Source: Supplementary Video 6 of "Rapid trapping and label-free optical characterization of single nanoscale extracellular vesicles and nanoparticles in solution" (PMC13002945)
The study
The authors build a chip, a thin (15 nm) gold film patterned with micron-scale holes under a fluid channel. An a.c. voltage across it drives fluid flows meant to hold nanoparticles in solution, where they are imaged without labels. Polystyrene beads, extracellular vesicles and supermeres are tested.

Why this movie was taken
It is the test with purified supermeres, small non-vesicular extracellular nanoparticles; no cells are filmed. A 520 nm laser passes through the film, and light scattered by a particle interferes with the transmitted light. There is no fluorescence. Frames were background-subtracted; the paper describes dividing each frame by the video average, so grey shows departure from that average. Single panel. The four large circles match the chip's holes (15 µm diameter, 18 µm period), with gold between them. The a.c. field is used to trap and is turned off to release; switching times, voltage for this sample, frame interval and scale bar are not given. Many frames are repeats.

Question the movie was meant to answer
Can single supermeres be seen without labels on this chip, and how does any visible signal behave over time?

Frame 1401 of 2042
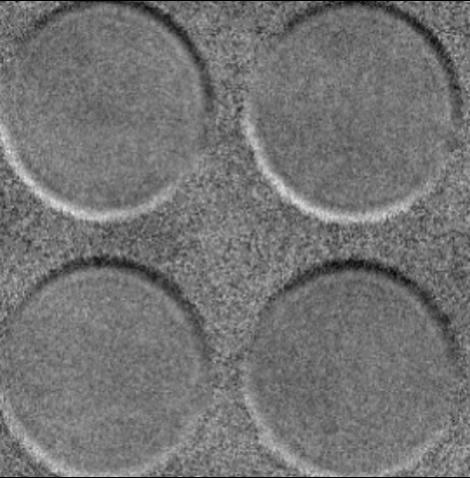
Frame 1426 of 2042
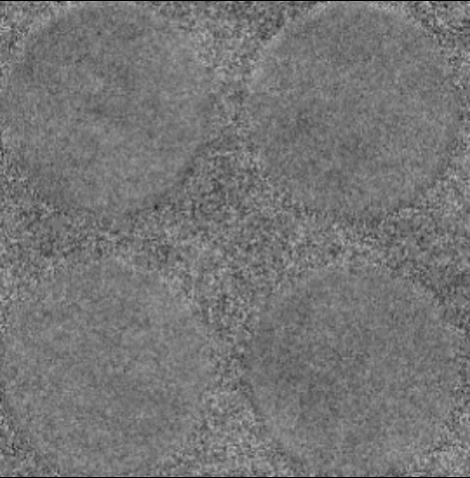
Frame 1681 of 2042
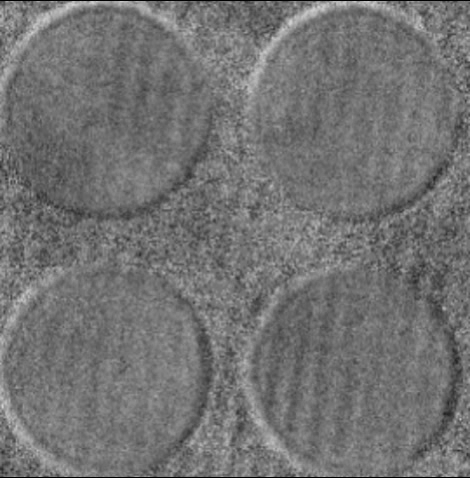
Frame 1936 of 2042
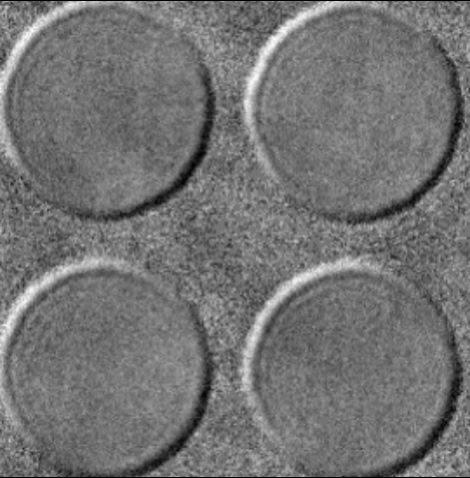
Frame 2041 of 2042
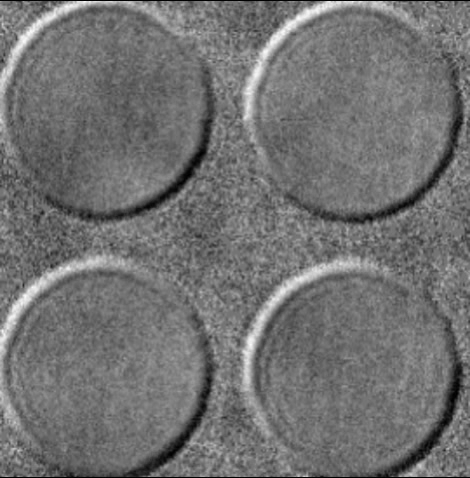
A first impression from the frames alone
The roaming particle takes small steps, which ties its size to the unstated frame interval and tests whether it can be a single supermere. The frames show a compact ring, then a dark spot, then a light ring or spot, then a dark spot, at frames 1691, 1749, 1807, 1866 and 1924. Scaled by the 18 µm hole period, it moves roughly 1.3 to 2.4 µm per 58 or so frames. If this is free diffusion in water at room temperature, Stokes-Einstein gives about 25 nm of diameter per millisecond of displayed frame interval, a rough value from only four steps. A particle of a few tens of nanometres therefore needs displayed frames about 1 to 2 ms apart. At ordinary video intervals the same steps would mean a particle hundreds of nanometres wide or a hindered one. This checks the identity without relying on contrast, which the notes leave open.

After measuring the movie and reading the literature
Particle in supermere movie may exceed 58 nm
One particle followed in the supermere movie takes steps too small for a freely diffusing 58 nm particle if the movie plays at the 120 frames per second that fits its sister movies, but that frame rate is not stated for this movie and no second particle could be measured.

A purified supermere should be very small: fluid AFM of the same cell line's particles gave a mean volume near 2,900 nm³ [33], and the source paper sizes one trapped supermere at 58 nm from contrast [5]. Does the particle wandering in the upper-left hole move like something that small?

Two limits come first. This movie's frame interval is not stated, my attempt to confirm it from shared vibration failed [36], and Fig. S8 could not be opened [16, 30, 41]. And there is only one particle.

The particle is real. With rim motion removed it is linked at 66 kept frames from 1689 to 2005; four earlier windows of the same hole give no track [21], while 56 of 56 synthetic particles placed in those frames were tracked [40]. It alternates between dark and bright [17, 21]. Mean squared displacement rises from 0.35 µm² at 4 frames to 4.75 µm² at 60 [22].

The sister bead and EV movies give a clock. The paper's field-off times, 11.67 and 4.67 s [3, 7], fall near frames 1400 and 561–581 [11, 12, 23], about 120 frames per second, and two EV slopes at that rate come within about 20% of the published ones [5, 26].

If the supermere movie shares that clock, the particle's step-based D is 2.6–3.5 µm²/s [24]. A free 58 nm particle should have about 7. None of 28 synthetic 58 nm particles gave steps as small, with either linker [40].

Several results hold this back. Steps were slightly larger than for nearly all synthetic 182 nm-like particles. Real controls are less well separated than synthetic ones: a fast EV, by position the paper's 77 nm one, gave step D of 2.6–4.1, overlapping this particle, though its slope was clearly higher [40]. The slope alone cannot exclude 58 nm [24, 40]. Contrast relative to the 127 nm EV suggests about 85 nm, equal noise and index assumed [21, 26]. I therefore claim only 'probably larger than 58 nm, perhaps 80–215 nm', conditional on the clock. Near 3 ms per frame, 58 nm would fit.

What the particle is (cluster, vesicle carry-over, other) is untested, as is whether it is the trapped supermere the paper sized. Something sat at the gap midpoint more often than at 300 other sites in frames 321–640 and not later [36], but no continuous track connects it.

The reader's rough scale (25 nm per ms; I get 19–22) and logic hold; the puzzle is conditional. The paper plots no supermere MSD in what I could open [5, 7, 15]. Combining diffusion with contrast is established [34, 39], and whether supermere preparations are mixtures has been asked before [43]. The frame interval would settle it.

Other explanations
1. Different clock, 35%: at about 2.6–3 ms per displayed frame (330–380/s), 58 nm fits. For: interval unstated, vibration test null (r 0.22 and 0.12; beads against EVs 0.38, significant). Against: two sister movies with similar frame counts fit 120 fps.
2. A 58 nm particle slowed near the wall, 5–10%: needs near contact for a threefold slowing (established hydrodynamics). Against: contrast reversals imply axial movement (inference). Not measured directly.
3. Linking or detection bias toward short steps, 5–10%: real, since tight linking reduced synthetic D from 7.06 to a median of 3.8. Against: loose linking recovered 6.8, and the observed value stayed below all 28. The real fast EV is still under-read, so real motion may be less well modelled than the synthetic tracks.
4. Noise, rim or fringe artefact: excluded for the track (control windows and injections).
5. Field still on, or flow: not testable, switching is not printed. Flow would add motion, making the true size larger; confinement would lower the slope.

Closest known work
PMC13002945 (source, opened): the same release-and-MSD sizing for beads and EVs; differs in giving the supermere a contrast size only.
PMC9119850 (passages opened): nearest method, iNTA, combines diffusion size and interferometric contrast; not supermeres.
PMC10366660 (passages opened): iNTA separates EVs from large lipoproteins by size and index; not supermeres.
PMC8656144 (passages opened): fluid AFM of DiFi supermeres, volume about 2,872 nm³, far smaller.
PMC9610496 (passages opened): asks whether exomeres and supermeres are homogeneous particles or mixtures that co-isolate by size; no optical tracking in those passages.
Left as new: only a conditional diffusion size for one particle in this movie.

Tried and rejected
Linking without rim removal latched onto the rim. Shared vibration as an independent clock: not significant. Averaging 12 frames for a static trapped spot: nothing clear. Continuous track from trap to hole: not built. Short EV passages (19–22 points) gave unusable, even negative, slopes. The top bead (300 nm) gave 7.2 against the paper's 5.4 and has a close neighbour; the lower bead (5.8) could be the 300 nm (5.4) or 200 nm (7.91) one. Repeats: no two kept frames four apart are identical; frames between were not available. My first report gave 120–215 nm; the real fast EV control widened this to 80–215 nm.

